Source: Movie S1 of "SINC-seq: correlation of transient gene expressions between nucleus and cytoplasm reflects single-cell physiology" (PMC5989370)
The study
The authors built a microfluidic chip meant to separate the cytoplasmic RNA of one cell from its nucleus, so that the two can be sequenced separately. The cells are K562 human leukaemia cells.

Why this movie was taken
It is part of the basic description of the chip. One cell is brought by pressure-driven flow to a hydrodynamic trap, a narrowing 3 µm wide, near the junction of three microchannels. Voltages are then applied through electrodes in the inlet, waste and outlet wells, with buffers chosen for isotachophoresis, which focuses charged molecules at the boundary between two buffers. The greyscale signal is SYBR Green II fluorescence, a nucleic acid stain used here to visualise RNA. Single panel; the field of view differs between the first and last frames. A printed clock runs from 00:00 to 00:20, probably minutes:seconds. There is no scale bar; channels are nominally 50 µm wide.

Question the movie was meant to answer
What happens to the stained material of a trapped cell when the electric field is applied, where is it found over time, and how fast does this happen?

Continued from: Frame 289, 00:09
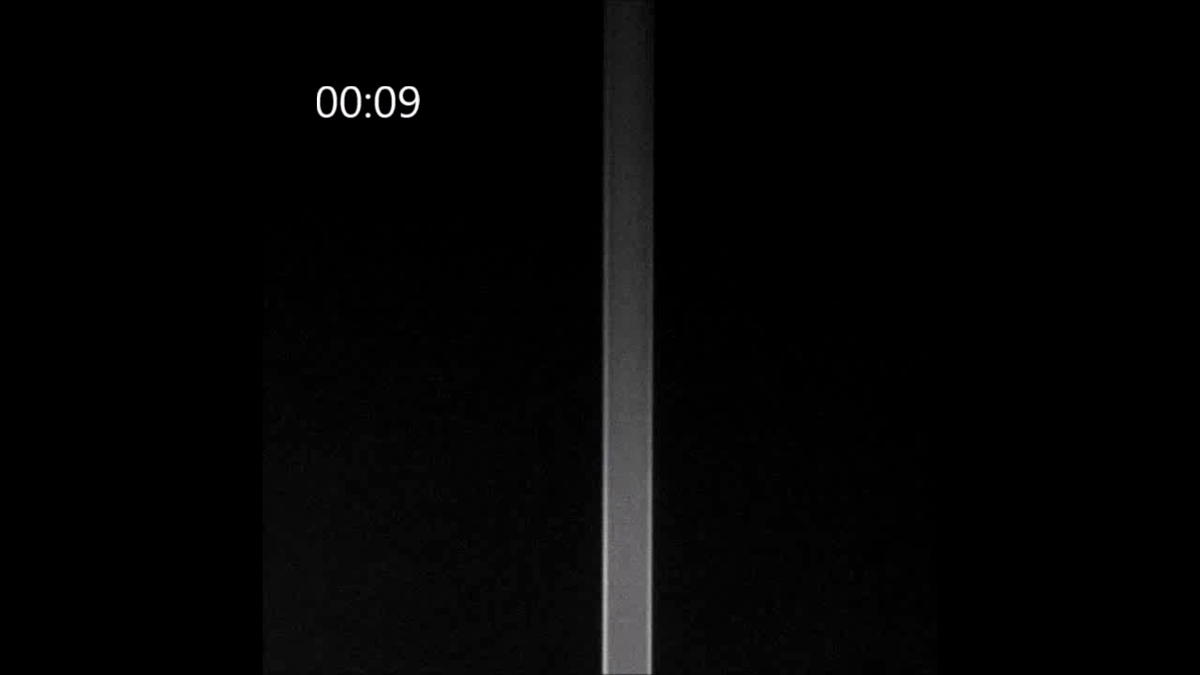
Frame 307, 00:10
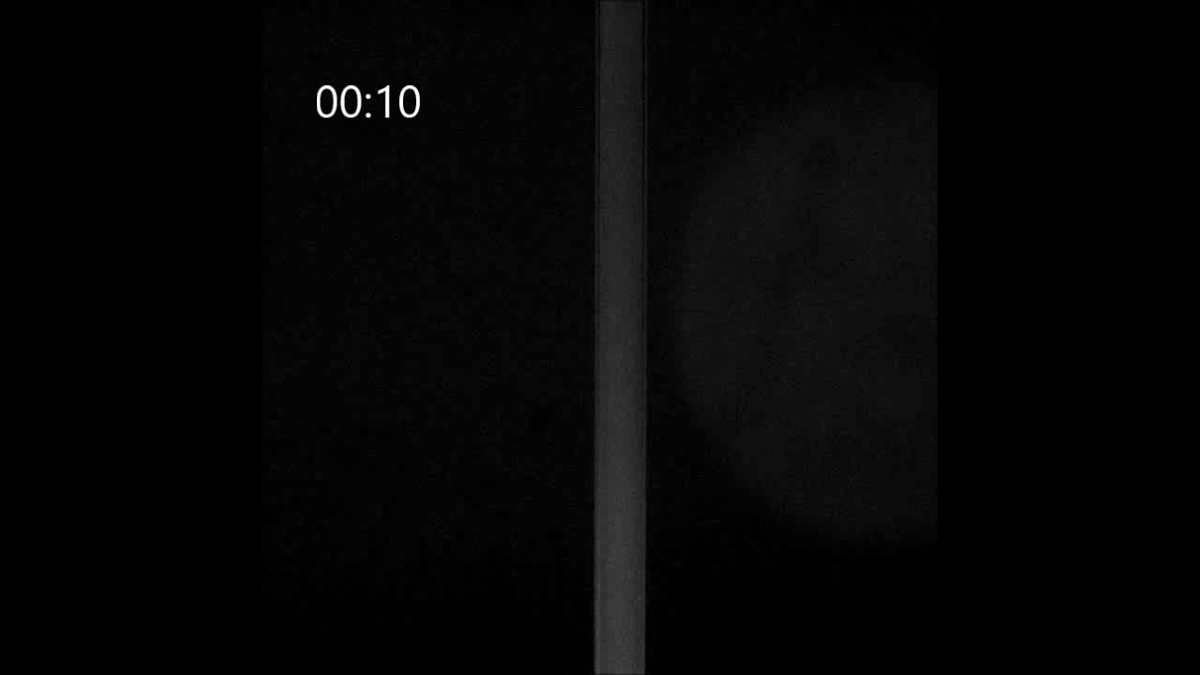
The released RNA has still not been reached, and this segment of channel, yet farther from the trap, carries no focused SYBR Green II band. A faint rounded patch beside the channel slides steadily back through the field. It lies outside the fluid, is several hundred µm across and is far too large to be a cell, so it is probably an out-of-focus part of the chip or its mount. Its movement supports the earlier inference that the view is still travelling, at very roughly 1 mm/s. That is faster than the band's early speed, so the view should overtake the RNA if it kept to that speed and stayed in this channel.

The channel glow is weaker and more even along its length, as expected if stray light from the trap side fades and mainly unbound dye remains. Moving to a dimmer place explains this without any loss of RNA, although RNA dispersed below detection remains possible.

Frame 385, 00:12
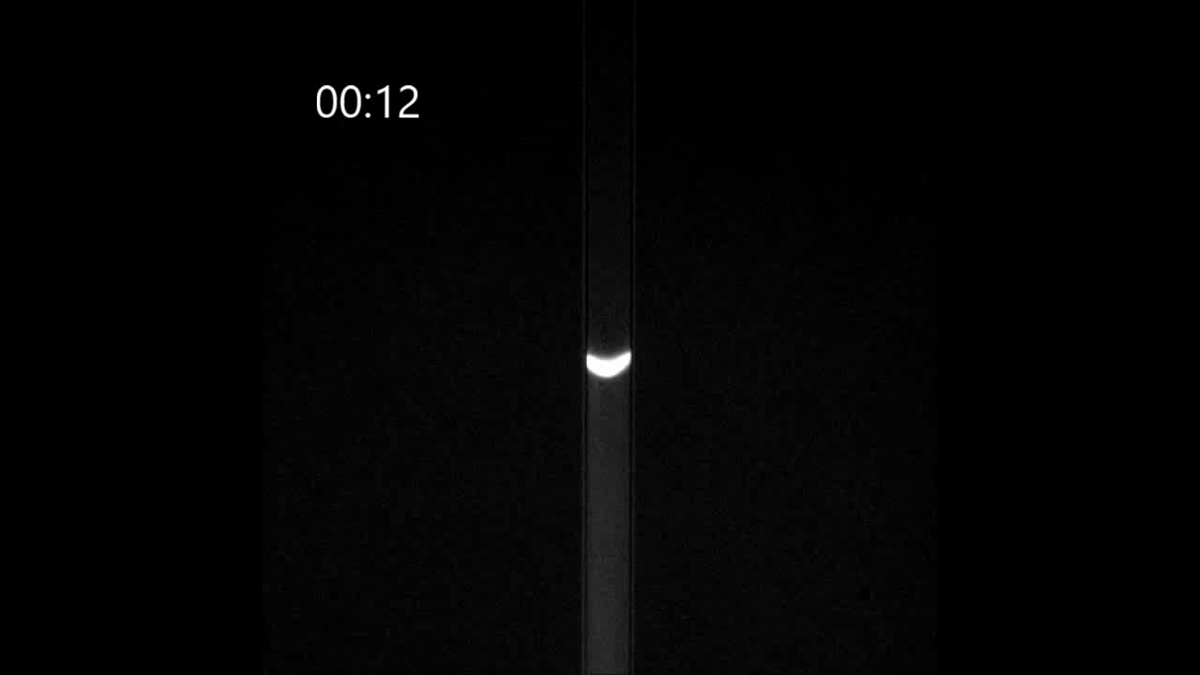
The released nucleic acid, most likely the cytoplasmic RNA, is now found as one tightly focused SYBR Green II zone, far from the nucleus left at the trap. It enters the field within the 00:10 second as the view overtakes it. At the speed of the early front it would then be about 1.7 mm from the trap, and the distance the view has covered is roughly consistent with that, so this is probably the same zone, although it was not followed continuously. The out-of-focus patch, taken as fixed to the chip, puts the band's own advance at about 160 µm/s. Its brief thickening at 00:11 is motion blur; afterwards it stays about 20 µm thick and spans the channel, so focusing outweighs diffusion. It looks far brighter than the early front, but the display became much more sensitive at 00:09, so the brightness does not measure how much RNA has collected.

Channel glow is higher behind the band and falls sharply ahead of it. This fits isotachophoresis, with RNA held between trailing and leading buffers, and corrects the earlier reading of the glow as evenly spread dye: dye brightness or concentration probably differs between buffers, though slower nucleic acid may trail. The band's centre lags its edges, probably because electroosmotic or pressure-driven flow is uneven across the channel. The dye alone cannot exclude DNA.

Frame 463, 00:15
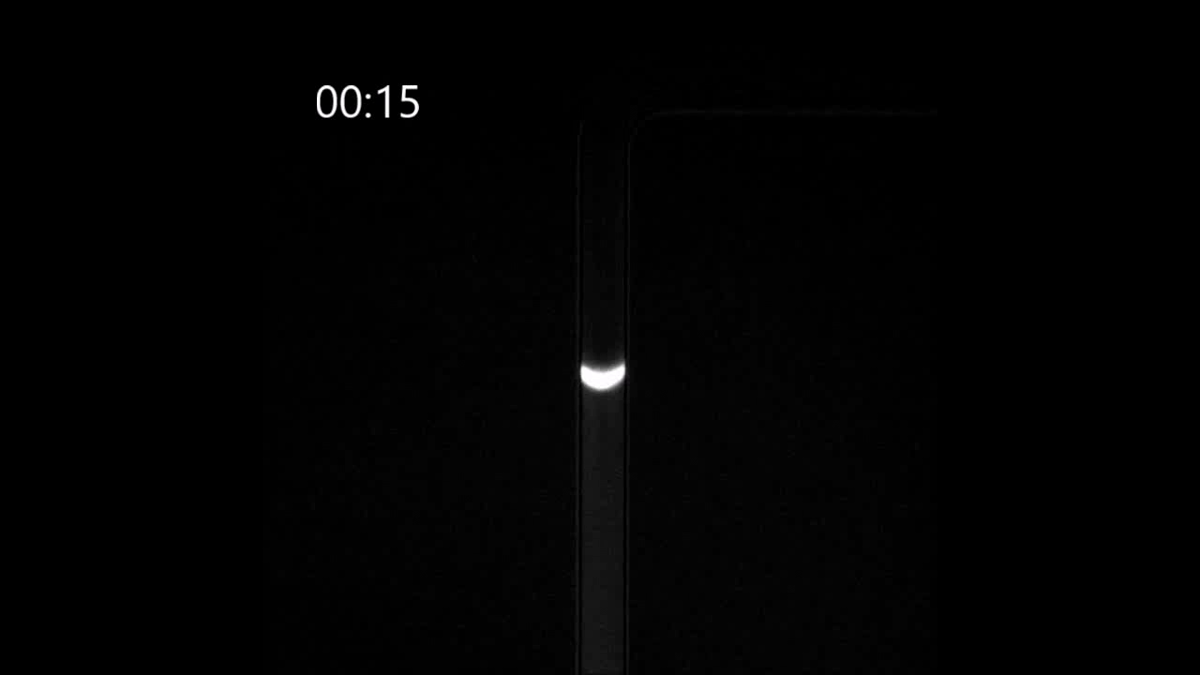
The released nucleic acid, probably cytoplasmic RNA, keeps migrating as one self-sharpening isotachophoresis zone and is now approaching the end of the straight channel. The band seems almost stationary only because the view follows it. A bend or opening that comes into view near the end gives a fixed reference, and the band closes on it at about 150 µm/s, somewhat slower than the 185 µm/s of the front near the trap. At fixed voltage the zone would slow as poorly conducting trailing buffer fills the channel behind it; trailing buffer typically has about a tenth of the leading buffer's conductivity (PMC5585209), though the voltage here is not shown. The bend is now about 300 µm away.

The SYBR Green II band keeps its thickness, spans the channel and still has a lagging centre, with no fragments splitting off. RNA that diffuses ahead or falls behind is therefore probably being returned to the buffer boundary, while uneven flow and focusing stay in near balance. Because the band is saturated, its steady look cannot show that no RNA is lost.

The glow behind it weakens, perhaps from less stray light or changing dye distribution; this is not clear evidence of RNA depletion. The retained nucleus remains out of view.

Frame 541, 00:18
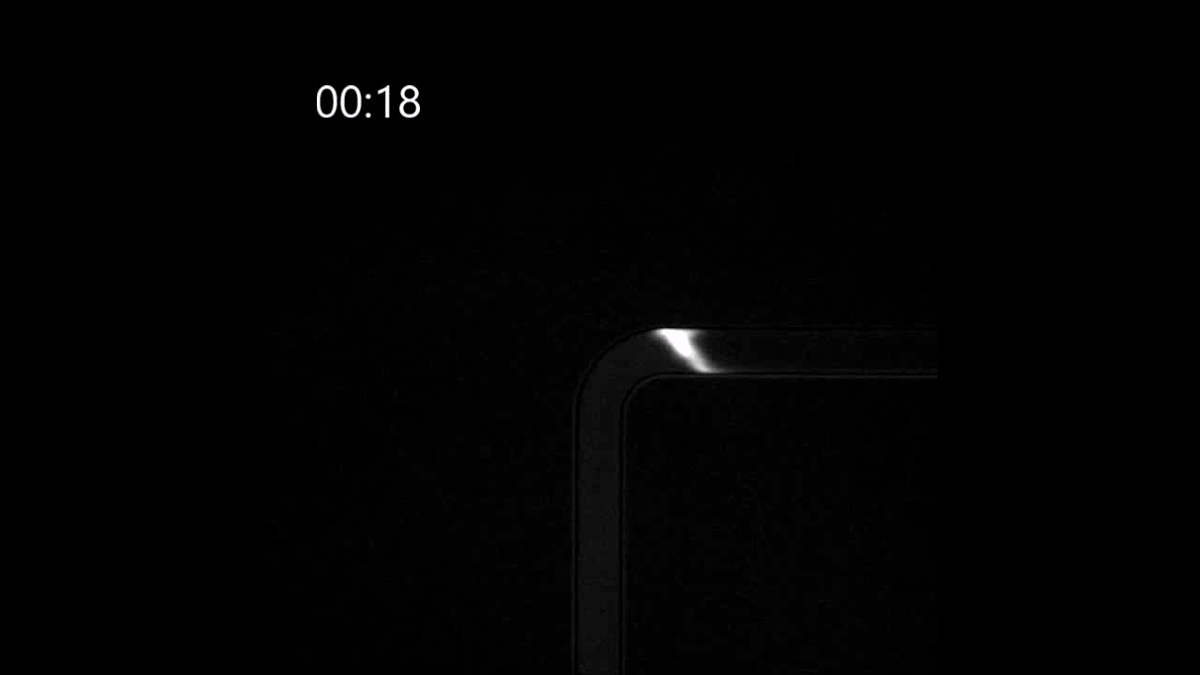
The released nucleic acid, probably cytoplasmic RNA, rounds the bend as one isotachophoresis zone, and the turn distorts it without breaking it up. It closes on the corner steadily at about 150 µm/s, much as before, and keeps its curved shape until it enters the turn. By 00:17 the band is a slanted streak nearly 100 µm long, its inner side leading and most of its bright signal toward the outer wall. The inner path is shorter, and the field there is probably stronger, so RNA near the inner wall gets ahead.

By 00:18, just past the bend, the streak is shorter and steeper across the channel. Refocusing is the likely cause: the lagging part sits in a stronger field and catches up, helped by diffusion across the channel. A faint forward fringe at the outer wall may be the leading edge of the curved profile re-forming. No stained fragment is left in the corner, so visible loss is small, though saturation prevents measuring it.

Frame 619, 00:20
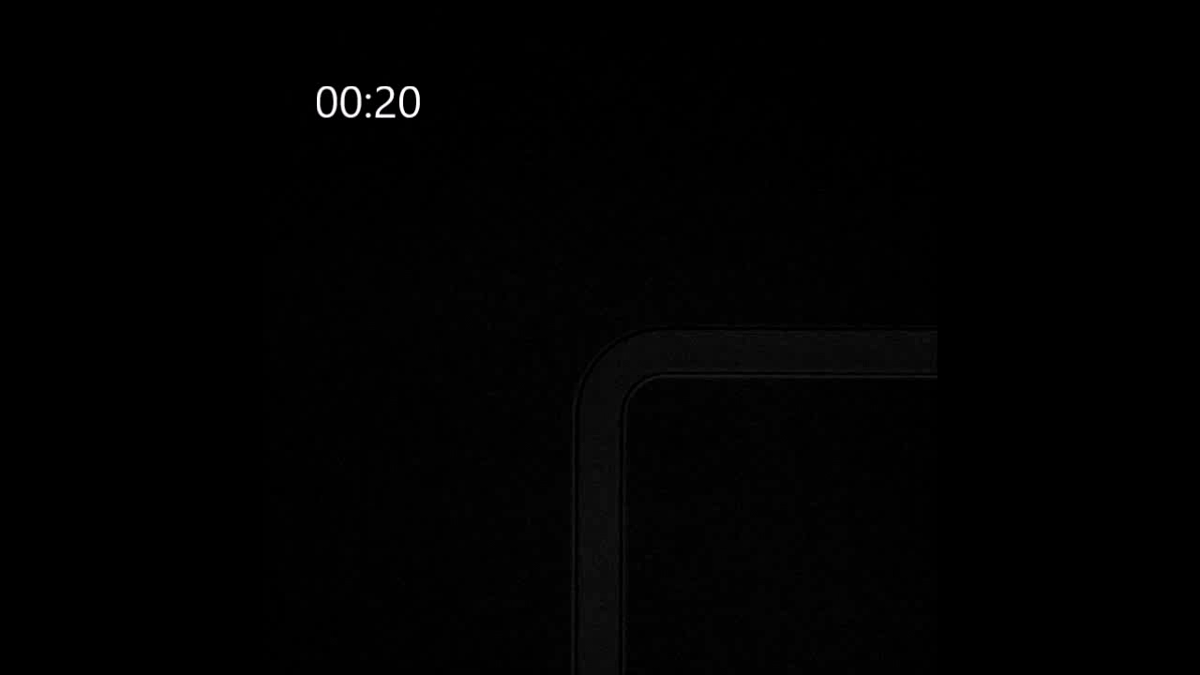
The released nucleic acid, most likely cytoplasmic RNA, recovers its focused form after the bend and leaves the field as one isotachophoresis zone just as the clock turns 00:20. Measured against the stationary corner, it travels at about 140 µm/s, so over the movie the zone has slowed gradually from about 185 µm/s. The slant is mostly gone within half a second, and by 00:19 the SYBR Green II band is again a nearly symmetric crescent about 20 µm thick, its centre lagging. The fringe at the outer wall becomes one of its leading edges, supporting the earlier guess. Focusing therefore corrects the distortion within roughly 100–150 µm of travel.

The fluid ahead is darker than the fluid behind, and the faint glow remains after the band exits, so stray light from the band cannot explain it. A difference in dye brightness or concentration between buffers fits better. No stained fragment trails, though dilute loss is possible.

Thus RNA released near 00:01 is probably still together some 19 s later, about 3 mm from the retained nucleus if the speeds seen here held throughout; the nucleus was last seen near 00:09. Delivery to the outlet is not shown.

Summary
A K562 cell keeps its RNA and its nucleus behind different barriers, and this chip exploits that difference. At 00:00 the cell sits intact at the 3 µm trap. At about 1.2 s stain enters the gap, by 1.4 s a SYBR Green II plume has passed it, and only then does the cell lose its round form, probably after electrical lysis. A faint front, probably the isotachophoresis boundary, runs ahead of the plume at about 185 µm/s. A stained fleck from the plume moves faster, at about 290 µm/s, and joins it before 00:03, while the trail clears by about 00:04. The retained body, most likely the nucleus, deforms and probably tumbles at the gap, but does not pass it while in view (to about 00:09), and no second plume appears. The view then moves along the channel and overtakes one band during the 00:10 second. That band spans the channel, about 20 µm thick, and slows gradually from about 160 to 140 µm/s, as expected if isotachophoresis keeps returning stray RNA to a boundary driven at fixed voltage. It is skewed at the bend near 00:17, refocuses by 00:19 and leaves as the clock turns 00:20.

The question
The movie answers this largely. It shows clearly that the stained material divides: part leaves within about a second of lysis, part stays at the trap until at least 00:09 (compare 00:00, 00:08 and 00:09), and a focused band is far downstream at 00:12. Capture of released material by the front is seen directly (00:01–00:02), as are the band's speed and bend transit (00:16–00:19). Identity is inferred, since SYBR Green II binds DNA too and no nuclear marker is present. The band was out of view from just before 00:03 until the 00:10 second, so its continuity is inferred from compatible speed and distance. Voltage onset is unmarked. Saturation, and a rise in display sensitivity at 00:09, prevent measuring yield or loss, and arrival at the outlet is not shown. In two unsuccessful runs from the same study, seen in bright field, the residue of the lysed cell left the trap back toward the inlet. A gap too narrow for the nucleus is therefore not enough to hold it; a net pull toward the gap must also persist.

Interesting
First, the retained body switches reversibly between flat, teardrop and rounded forms (00:05–00:08), changing between successive views 0.2 s apart. This could be elastic recoil of lamina and chromatin, or an uneven body tumbling. I am confident of the shape changes, not the cause. Labelled lamin and histone, imaged unsaturated and faster, would separate these.

Second, the body at 00:08 at its widest looks at least as large as the whole cell at 00:00, about 30 µm, despite losing material. The nucleus may have swollen in the new buffer, as isolated lymphoblast nuclei do in low salt (PMC8933507), or kept endoplasmic reticulum and cytoskeleton with bound RNA. Confidence is moderate for the size, because glare inflates mainly the saturated cell, and low for the cause. Membrane and nuclear markers, plus sequencing for ER-bound transcripts in the retained fraction, would test this.

Third, release is one burst with a short tail, with small stained projections and a fragment left beside the gap. At least one discrete fleck also left with the plume and joined the band. Freely soluble RNA may leave at once while anchored RNA or loosened chromatin stays, but the fleck could be a ribonucleoprotein cluster, a membrane-bound remnant or escaped DNA. Confidence is high for the burst and the fleck's capture, low for the identity of fragment and fleck. DNase or RNase controls, a DNA-specific dye and higher sensitivity would help.

